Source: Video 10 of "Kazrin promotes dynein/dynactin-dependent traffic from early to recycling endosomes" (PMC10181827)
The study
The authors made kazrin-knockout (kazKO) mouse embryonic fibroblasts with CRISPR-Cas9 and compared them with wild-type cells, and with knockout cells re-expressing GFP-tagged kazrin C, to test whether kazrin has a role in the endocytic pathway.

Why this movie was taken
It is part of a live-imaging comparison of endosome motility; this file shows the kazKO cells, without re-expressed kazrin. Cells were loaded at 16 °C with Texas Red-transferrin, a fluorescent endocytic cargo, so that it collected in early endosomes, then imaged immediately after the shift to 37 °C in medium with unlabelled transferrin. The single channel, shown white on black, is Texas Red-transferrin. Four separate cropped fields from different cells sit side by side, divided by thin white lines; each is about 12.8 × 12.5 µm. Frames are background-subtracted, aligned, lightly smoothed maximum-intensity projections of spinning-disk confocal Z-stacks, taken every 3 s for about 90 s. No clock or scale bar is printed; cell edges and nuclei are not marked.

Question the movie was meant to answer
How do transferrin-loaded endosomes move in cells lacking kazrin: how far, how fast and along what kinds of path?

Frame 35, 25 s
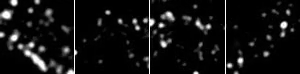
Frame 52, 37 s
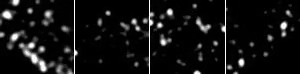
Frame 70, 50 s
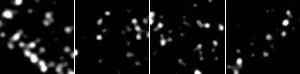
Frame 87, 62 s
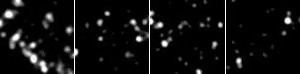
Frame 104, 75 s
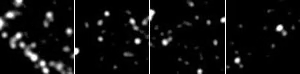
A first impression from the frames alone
A long-lived faint strand network links two endosomes to an off-field compartment, and one of them doubles its load while linked. From about 30-33 s a faint strand runs from the middle chained endosome to a fan-shaped faint patch at the field's edge. It can be followed until about 72-75 s and is largely gone by 79-82 s. From about 59-62 s the bright lower endosome also has a faint link to the same edge patch, making a converging three-way shape. The lower endosome brightens sharply at about 57-60 s, by more than its dimming neighbour loses, so the off-field compartment is a candidate for the unseen source. A tubule lasting about 40 s that passes cargo between endosomes would differ from the usual picture of short-lived sorting tubules that break off. Continuity of the strand and cargo flow along it are inference. Arrival from another depth remains possible.

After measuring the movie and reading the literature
Filling endosome may draw on visible neighbour
In one cell, a faint strand from an endosome to something at the picture's edge is real and lasts about 45 seconds, but nothing shows that it fills the neighbouring endosome, which may instead gain cargo from a visible body that dims on its other side.

In one kazrin-knockout field, a faint strand joins the middle endosome of a short chain to a faint patch at the crop edge. It is there: its weakest point is 26-39 grey levels at 14 of 15 time points from 28 to 71 s, against 1-6 on a control path, and it has faded by 78-84 s. It is blur-limited with a dark flank. A separate link from the lower endosome to the patch is distinct only at about 59-68 s. At 3 s sampling, one tubule cannot be told from carriers on one track.

Nothing shows that the strand delivers cargo. The lower endosome first appears at 43 s and rises 3-4-fold by 59 s, while the edge patch ends brighter, not dimmer. The first reader listed that as refuting, although a cropped compartment could refill unseen.

A visible body on the left is a better candidate. It loses 3916 units over 46-59 s, two thirds of the lower endosome's 5903 gain, and at 46-50 s its loss is the largest in the field. Twice, signal seems to pass from it to a lobe on the middle endosome and then to the lower one.

That case is weaker than it looks. In only one of the four steps where the lower endosome gains at least 1000 units does the left body clearly lose a matching amount; one more is weak and two do not match. The correlation with lower plus middle, -0.50, has a corrected p of 0.053, and falls to -0.21 without that one step; against the lower endosome alone the corrected p is 0.49. Nearby losses beside gains are common by chance: 5 of 17 gain events here with 2.3 expected, and 8 of 32 with 7.8 expected in field 1. The field total doubles, so arrival from another depth stays a serious rival, which no Z data here can test. I put the left-body reading at about 0.5 and depth at about 0.33.

Lasting bridges are not shown to be a knockout trait: of four detector hits viewed, one per movie, one looks like a bridge, in a GFP-kazrin C-Nt cell. The wider field was not located in Video 8.

The source paper measures trajectory length and speed; Figure 6 and both supplements mark no strand or transfer. Endosome fusion, fission and cargo exchange are established, and endosomal buds can last through a two-minute film. What is seen is one strand and one dimming-brightening episode; fusion, flow, cause and any role of kazrin are untested.

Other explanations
(a) The lower endosome, wholly or mainly, arrives or is focused from another depth, with in-field dimming coincidental: about 0.33. For: maximum projection, field total doubles, the donor correlation does not survive correction. Against: the 46-50 s match and the two lobe losses.
(b) Cargo comes from the off-field compartment through the strand: about 0.07. For: lower-edge path from 46 s; one third of gain unexplained. Against: edge patch does not dim over 46-59 s (+818), though it falls 230 in one of four gain steps; edge versus lower correlation is +0.31, where a donor would be negative; the strand predates the lower endosome by 15 s. Not excluded, since the compartment is cropped and could refill.
(c) The lower spot buds from the middle alone: about 0.07. The middle falls 1117 at 40-43 s and 1596 at 53-56 s, but ends +1298 over 46-59 s.
(d) Strand is a display, compression or divider artefact: under 0.05. It is 12 px long with a dark flank and vanishes while the divider stays.
(e) Strand as one tubule versus repeated carriers on one track: about even; beaded at 71-78 s.

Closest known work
Nearest opened: PMC9359993 (passages): live imaging of Rab5 and Rab11 vesicles docking by kiss-and-run on SNX1 tubular sorting networks, with cargo flow, in worms and HeLa. Same kind: small carriers meet a compartment and cargo passes. Differs: named markers, 0.78-1 s frames, tens of events; here one unmarked case with net gain.
PMC4071412 (review, passages): early endosomes show rapid fission and fusion and exchange cargo across a dynamic network.
PMC9274145 (passages): late-endosome buds filmed for 2 min; about 39% undergo fission with rescue, about 10% with coronin loss. So necks lasting tens of seconds are ordinary; differs in being late-endosome buds.
PMC6028553 (passages): cites actin-stabilised endosomal tubules; the original, PMC3058345, could not be opened.
PMC5179261 (passages): spastin loss elongates tubules; automated tubule counts, no transfer found in passages read.
Abstract only: PMC5412567.
Left as new: only this single strand in this cell type and cargo, with no tested function.

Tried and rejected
Locating the field in Video 8: no match over scale and time, rotation not tried. First bridge detector scored the known strand at only 3 points; discarded, replaced. Genotype comparison of bridges: rejected. Edge patch as donor: no net loss. Left-body measure at three radii: 4471-4660 to 690-742 over 46-59 s in each. Base rate of nearby same-step losses: fields 1-4 gave 8/32, 5/17, 30/57, 8/20 against 7.8, 2.3, 20.6, 4.1 expected from other steps; mostly weak evidence, since moving spots create paired gains and losses. Correlation as proof of the left donor: rejected after correction.

